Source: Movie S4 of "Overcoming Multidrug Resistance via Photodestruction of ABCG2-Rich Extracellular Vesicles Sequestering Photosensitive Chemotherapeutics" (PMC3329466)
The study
The authors work with cultured human breast cancer cells resistant to many drugs. Neighbouring attached cells form extracellular vesicles (EVs) between them, whose membrane is rich in the drug pump ABCG2 and is part of the plasma membrane of the cells forming them. They test what light does to cells loaded with fluorescent, light-sensitive anticancer drugs.

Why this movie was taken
It tests topotecan, a naturally fluorescent drug transported by ABCG2, alongside another drug class, the imidazoacridinones. Live MCF-7/MR cells (mitoxantrone-resistant MCF-7 subline) were grown in riboflavin-free medium to avoid autofluorescence, then given topotecan (1 µM, 24 h by the figure legend). Green is taken to be topotecan fluorescence. Lysotracker red and Hoechst were also used in the matching figure, but no separate red or blue signal is evident in the two frames seen. Single panel, widefield, ×630. Continuous blue light (470 nm) both illuminates and images; one frame every 5 s, about 16 min. Printed labels: EV, extracellular vesicle; N, presumably nucleus. Scale bar 10 µm.

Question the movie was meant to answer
Does continuous blue light change the EVs or the distribution of topotecan in these cells, and if so, where and when?

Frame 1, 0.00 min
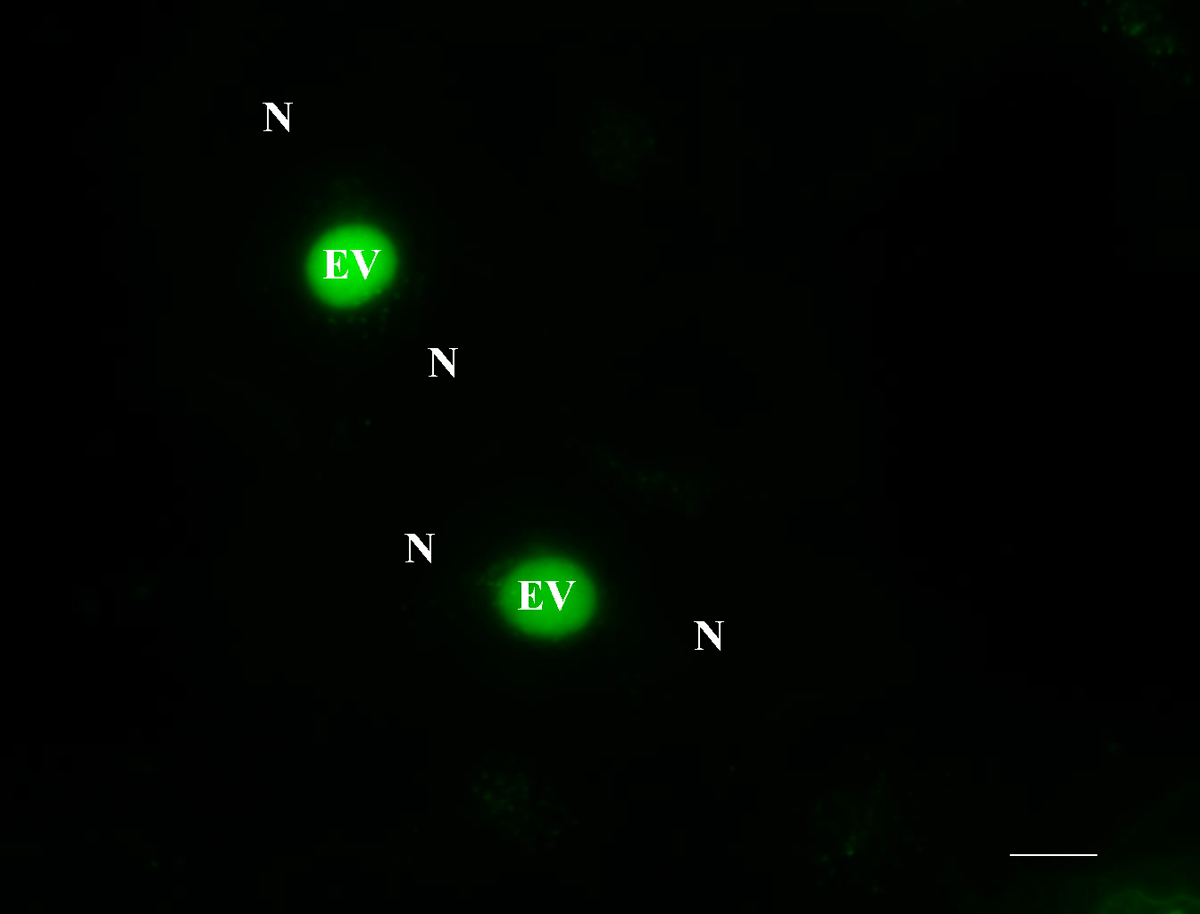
These drug-resistant breast cancer cells have concentrated topotecan in sealed compartments between neighbours, keeping it away from the nuclei, where its target, topoisomerase I, acts on DNA. Each extracellular vesicle (EV) is a lumen enclosed by the plasma membranes of the attached cells around it. In earlier work on these cells, ABCG2 in that membrane used ATP to pump its substrates from the cytoplasm into the lumen, so the EV serves as a shared drug dump.

Two EVs, each about 10 µm across, are filled with topotecan fluorescence through their whole lumen, while the cytoplasm and the labelled nuclear positions beside them are almost dark. A gradient this steep fits active pumping and a membrane that holds the drug in. Faint puncta beside the EVs and in other cells are probably lysosomes or endosomes holding a little drug, since topotecan is a weak base, though no separate Lysotracker signal confirms this.

The blue light that reveals topotecan also excites it, and could make it generate reactive oxygen where it is most concentrated. The experiment therefore tests whether the EV membrane can withstand its own cargo under light. For now, both EVs look intact, rounded and loaded, with no evident leakage into the cells.

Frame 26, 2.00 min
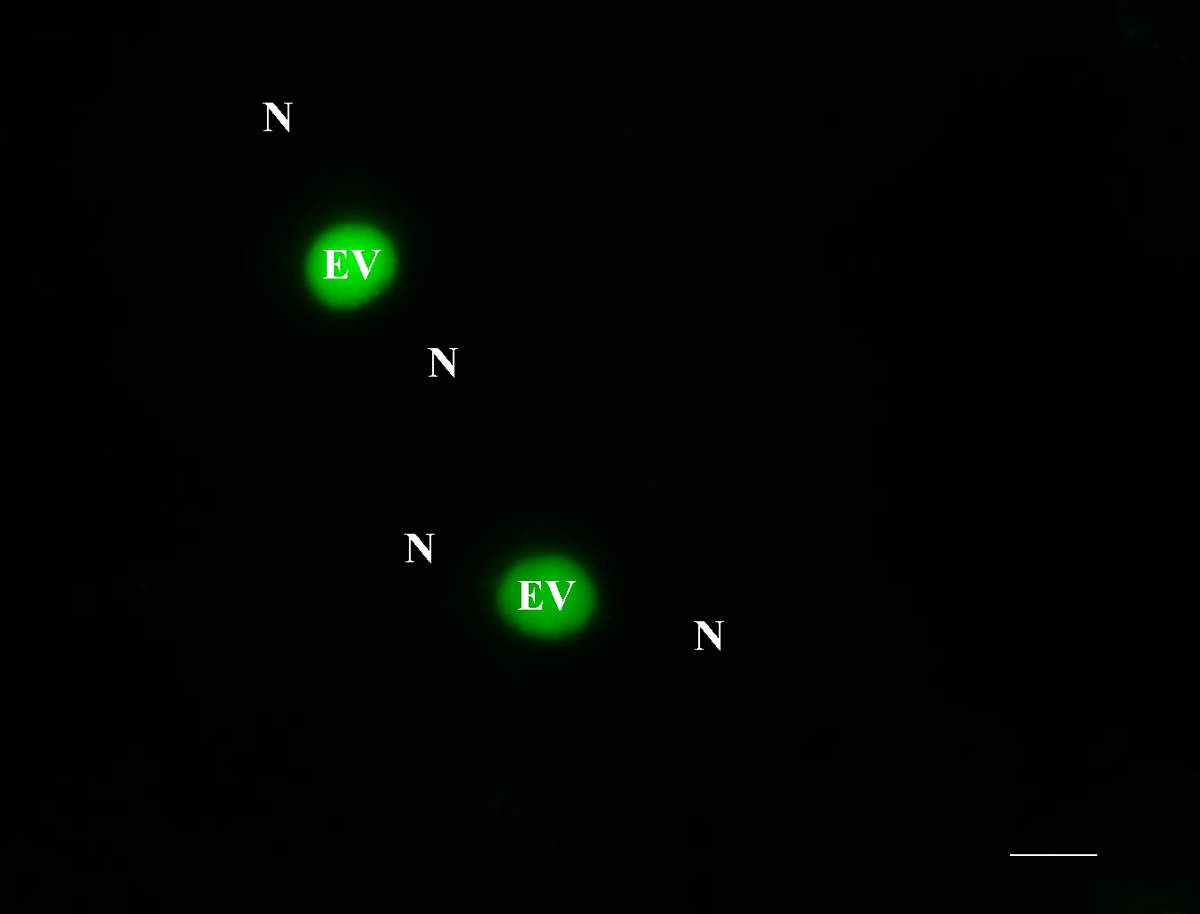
The EVs keep their topotecan through the first two minutes of blue light, while the small intracellular stores lose most of their signal. The puncta beside both EVs and in the surrounding cells lose roughly half of their brightness within about half a minute and then keep fading, with faint remnants left at two minutes. Photobleaching of a small drug pool is the simplest explanation. Light-damaged lysosomes could instead have spilled their drug, but no brightening of cytoplasm or nuclei accompanies the loss. In the same study's movie of C-1266, a different drug, lysosomes fade within seconds while the nuclei brighten; nothing like that happens here, although a small release could be too dilute to see. Some of the lost signal may also have been residual cell autofluorescence.

Both EVs keep their outline, evenly filled lumen and brightness relative to each other. Their membrane therefore still holds the drug gradient. Slow bleaching inside them cannot be judged, because each frame appears to be scaled to its brightest structure, the upper EV. Any oxidative damage has not yet visibly breached the membrane.

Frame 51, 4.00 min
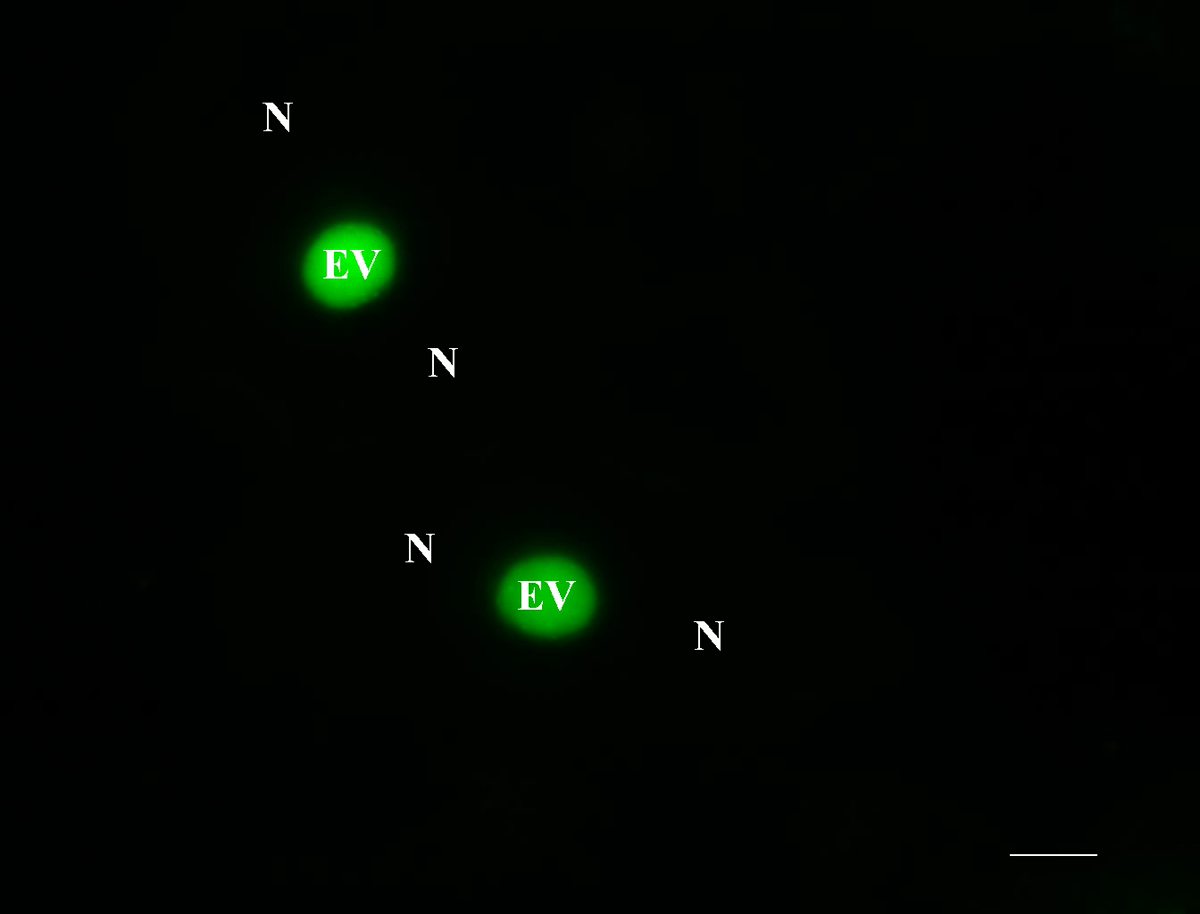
The EVs still hold their topotecan after four minutes of continuous blue light, with no visible release since two minutes. Both lumens stay evenly filled and rounded, and their brightness relative to each other is constant within about 2%. The cytoplasm and labelled nuclear positions beside them remain dark, so no detectable drug has returned to the cells.

The persistent contrast between lumen and cytoplasm means that the membrane barrier is still working. It does not show whether ABCG2 is still pumping, because an intact membrane could hold drug already loaded. Nor does it show how fast drug bleaches inside the EVs: the display appears to follow the brightest EV, so a loss shared by both would be hidden. Topotecan is chiefly excited at shorter, ultraviolet to violet wavelengths, so 470 nm light probably excites it only weakly and generates reactive oxygen slowly. Oxidative damage could also be building up in the membrane without yet making it leak. The intracellular puncta have not recovered, which fits bleaching without rapid refilling, but does not exclude earlier release.

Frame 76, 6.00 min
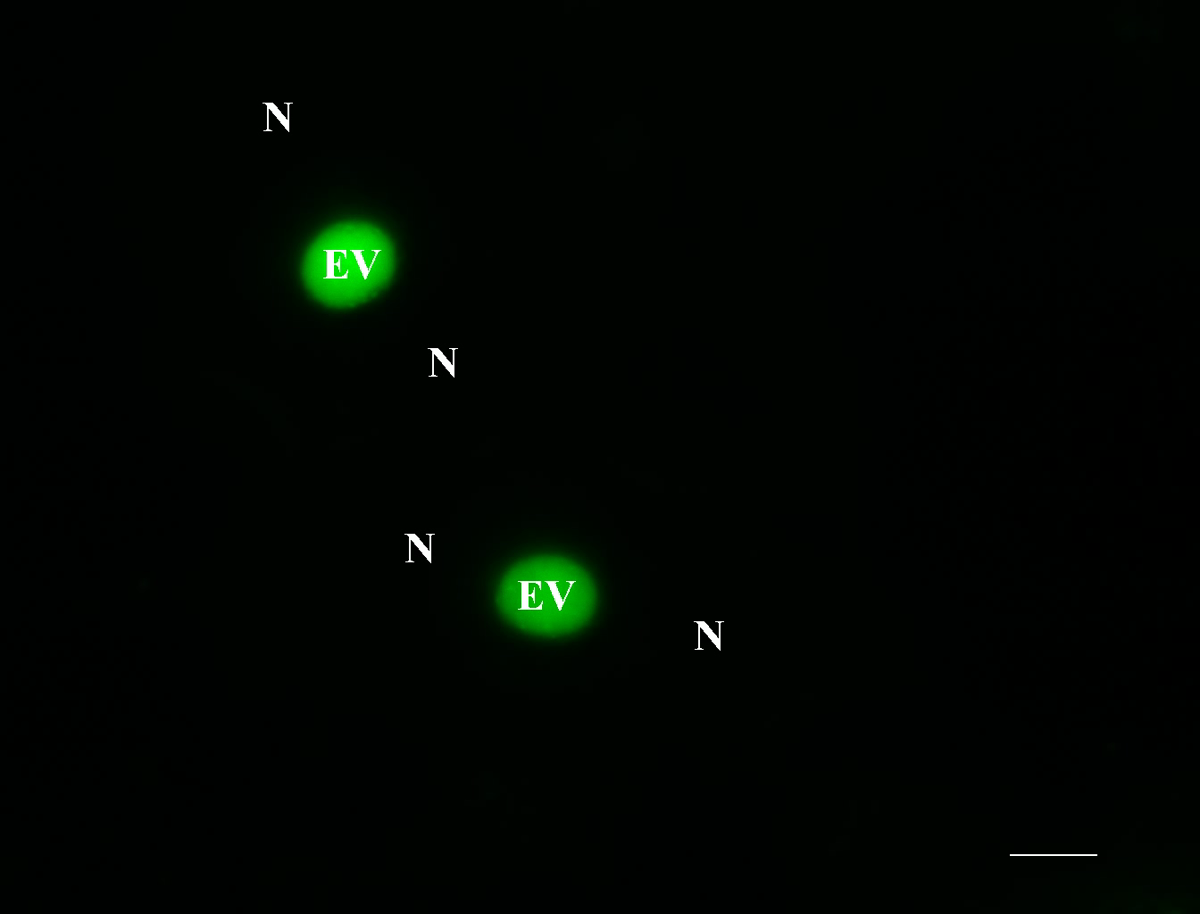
The EVs keep their topotecan through six minutes of blue light, with no visible release since four minutes. Both lumens remain evenly filled, rounded and equally bright relative to each other, and the adjoining cytoplasm and labelled nuclear positions stay dark.

This argues against any large breach so far. A molecule as small as topotecan would diffuse across a 10 µm lumen within about a second, so a wide tear should light up the neighbouring cell within a frame or two. A slow leak is harder to exclude, because escaping drug would be diluted in much larger cells and ABCG2 might pump some of it back. The EVs neither swell strongly nor collapse, as might be expected if the membrane or the cell junctions sealing them were failing: since the start, the upper outline has grown by about 6% in area and the lower by about 2%. Slight swelling or a small change of shape or focus could explain that. Sublethal oxidative damage to lipids or ABCG2 would not show here.

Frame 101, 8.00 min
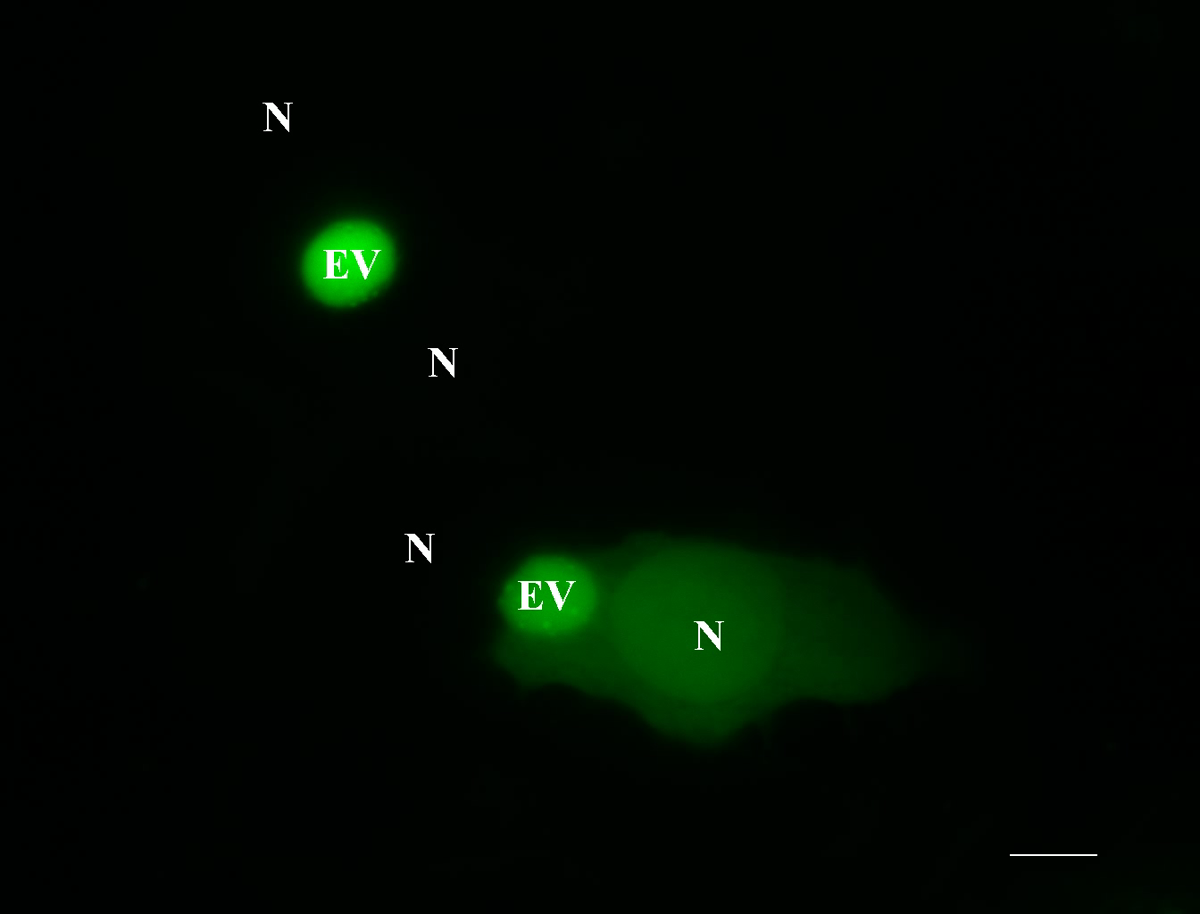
The lower EV now leaks topotecan into just one of the cells that enclose it, starting very faintly at about 7.2 minutes and plainly by 7.4. In the first 10 to 20 seconds the cytoplasm next to the EV leads, then nucleus and far cytoplasm follow, so the drug spreads outward from the EV and mixes through the cell within about half a minute. The signal keeps rising to 8 minutes. The labelled cell on the EV's other side stays dark, so probably only the membrane contributed by the filling cell has failed, perhaps through lipid peroxidation by drug-generated reactive oxygen. The upper EV shows no leak.

The gradual rise, with the EV still rounded and brighter than the cell, favours small or partial permeabilization over a wide tear. Topotecan is small enough to pass nuclear pores; the nucleus's stronger signal could reflect DNA binding or greater thickness. The sharp cell outline suggests the outer membrane still retains much of the drug. The EV itself dims by only about an eighth, but light from the filled cell above or below it probably hides part of the loss; its excess over the nearby cytoplasm has already fallen by over a third. Dequenching on dilution could add to the cell's gain.

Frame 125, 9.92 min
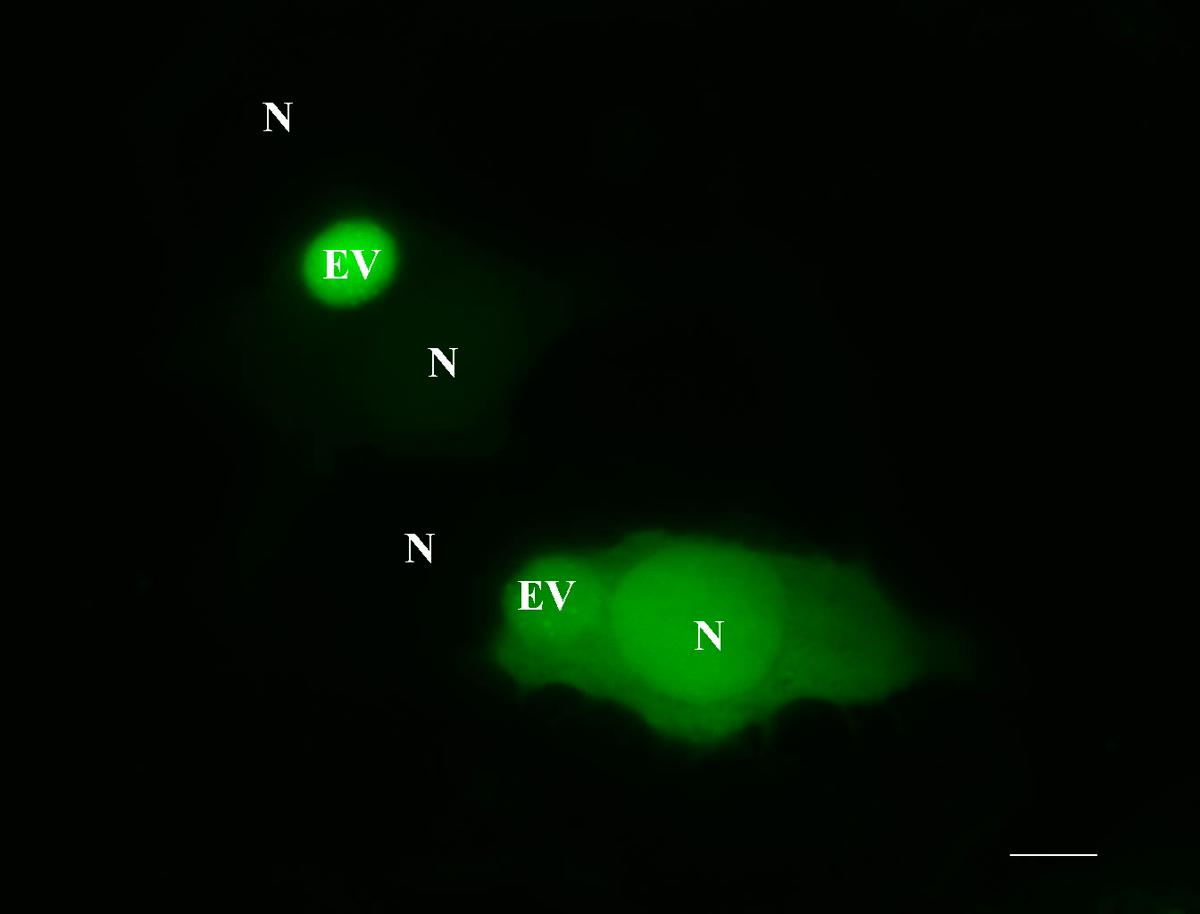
The lower EV has lost most of its concentrated topotecan to the neighbouring cell, and the upper EV has begun to leak. The lower cell fills fastest until about 8.5 minutes and levels off between 9 and 9.6, while its EV keeps dimming, as expected when the gradient driving the leak runs down. The slight further brightening of the lower cell and its EV after 9.6 minutes is probably a display effect: frames seem scaled to the upper EV, which is now losing drug. The lower EV is still rounded and about 1.5 times as bright as the thin cytoplasm beside it, so it lost its barrier without visibly collapsing. The nucleus matches the EV and is about 1.6 times as bright as that cytoplasm, a ratio that has been steady since about 8.8 minutes. DNA binding and nuclear thickness could both contribute, and a steady ratio suggests rapid exchange rather than continuing nuclear build-up. The cell outline stays sharp.

From about 9.7 minutes, the upper EV starts filling one adjoining cell, nucleus included, while remaining bright itself. The labelled cell on its other side stays dark. This second one-sided failure, over two minutes after the first, fits light damage accumulating separately in each EV until one cell's membrane gives way.

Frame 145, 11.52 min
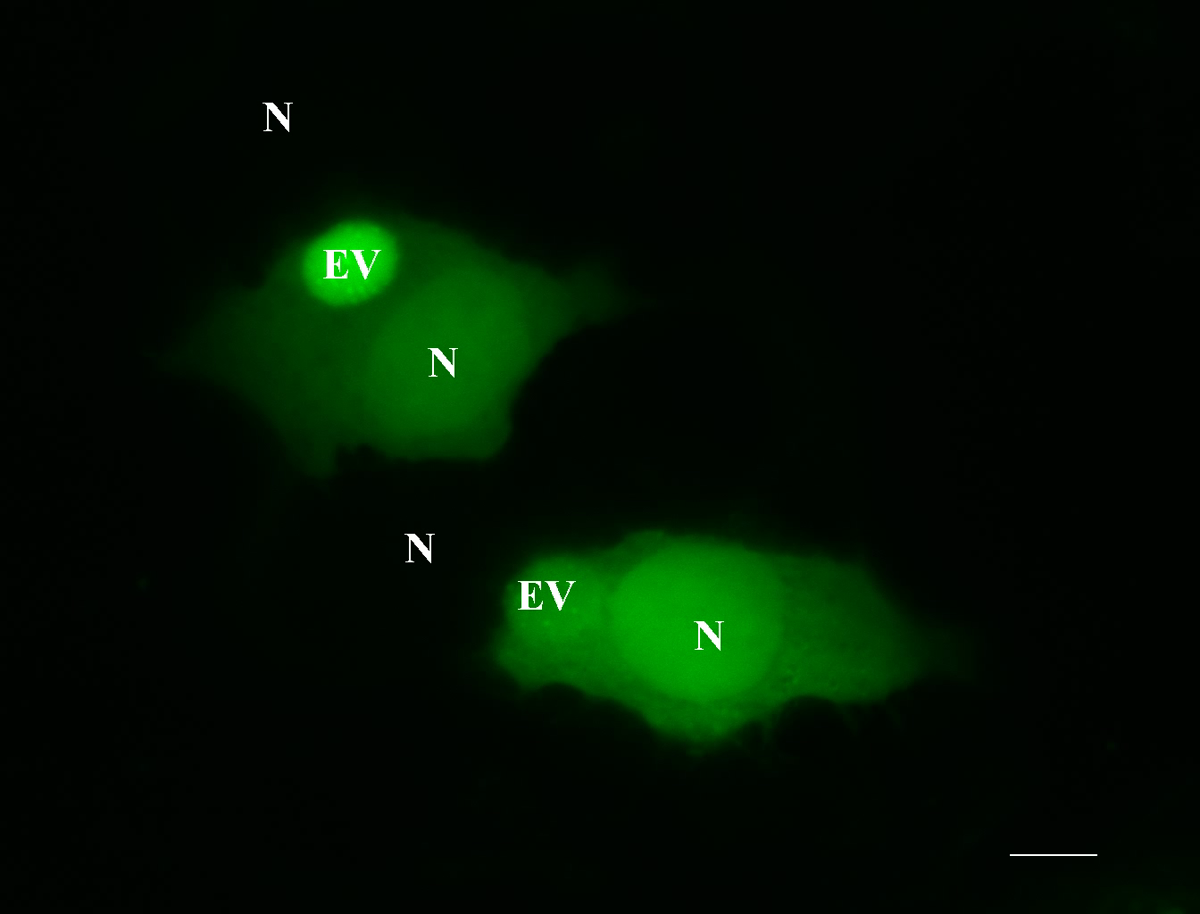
The upper EV now leaks topotecan steadily into the one cell it opened onto, while the lower EV and its cell approach balance. The upper cell brightens throughout, in its cytoplasm and nucleus together, with no bright front spreading from the EV. Drug therefore mixes through the cell faster than it enters, so passage across the damaged membrane probably sets the pace. From about 10.5 minutes its nucleus is about 1.5 times as bright as the cytoplasm, as in the lower cell, supporting DNA binding and greater nuclear thickness as shared causes.

The upper EV stays rounded and looks nearly as bright as before, but frames appear scaled to it, so its loss is hidden. The lower cell seems to gain light until 10.5 minutes just as this leak accelerates, which points to a real drop in the upper EV. Its contrast over its own cytoplasm falls from about ninefold to threefold. Fine specks, hinted at before the leak, now stand out along the rim facing the filled cell; these may be microvilli-like membrane folds, known from EVs in other work (PMC3025911), or small vesicles beside the membrane.

The lower EV is only modestly brighter than its cell. After about 10.7 minutes EV, nucleus and cytoplasm all dim, with nucleus and cytoplasm in fixed proportion, which fits bleaching or efflux better than transfer into the nucleus. The labelled cells across both EVs remain dark.

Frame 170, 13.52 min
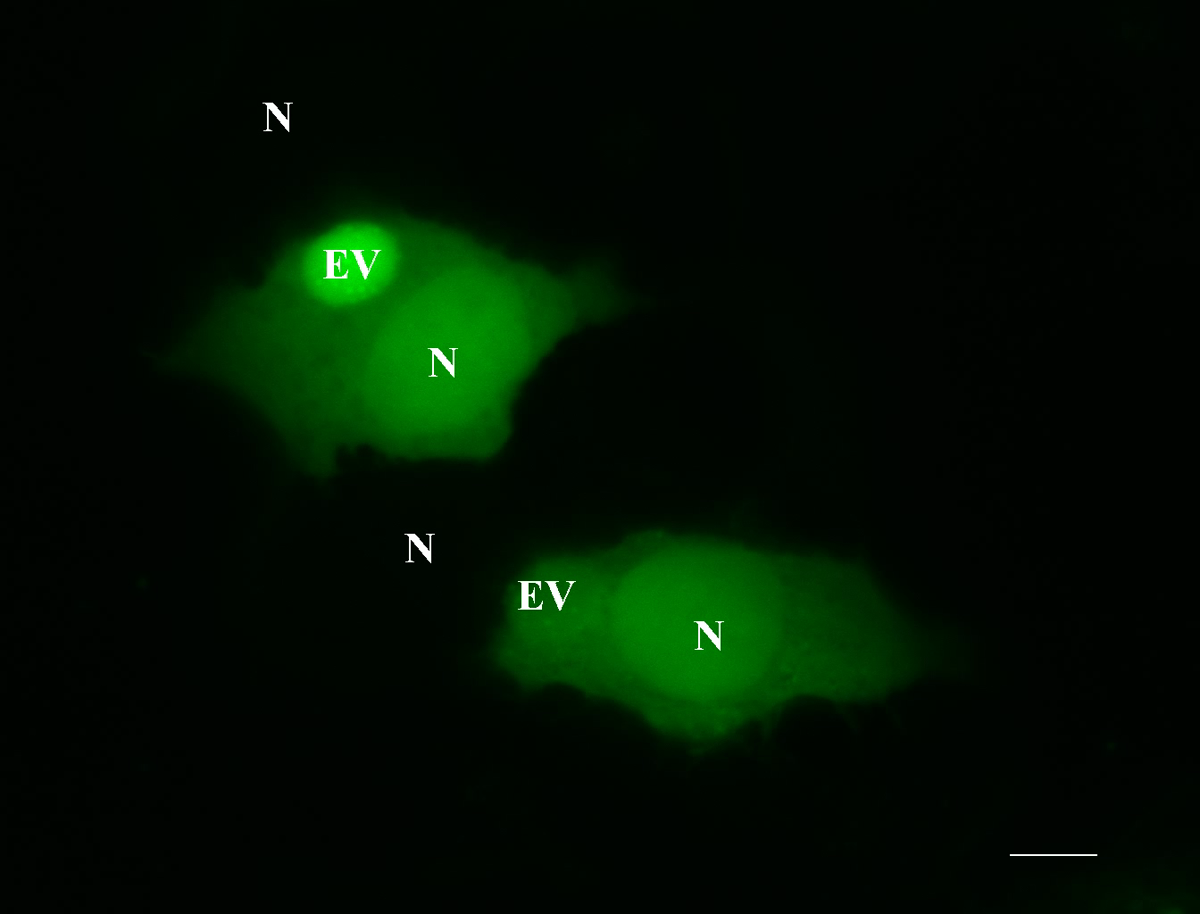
The two cells have moved in opposite directions: the upper one is still gaining topotecan from its EV, while the lower one is losing signal throughout. The upper nucleus overtakes the lower one at about 12.5 minutes and is now about a quarter brighter. It stays about 1.6 times as bright as its own cytoplasm, so both compartments are filling together. The EV remains about 2.5 times as bright as the cytoplasm, so a gradient still drives the leak, nearly four minutes after it began. This slower discharge than in the lower EV suggests a smaller or less permeable lesion.

In the lower cell, nucleus, cytoplasm and spent EV fade together, by about a quarter over these two minutes. The ratio of nucleus to cytoplasm does not change, so drug is leaving or bleaching across the whole cell rather than moving between compartments. With the EV reserve nearly exhausted, bleaching is probably unmasked. Efflux across the outer membrane could add to it: the lactone form of topotecan crosses membranes (PMC2747574), ABCG2 exports the drug, and drug diluted into the medium would be invisible. The cell outlines stay sharp without obvious blebbing, and the labelled cells across both EVs remain dark, so the failure is still one-sided.

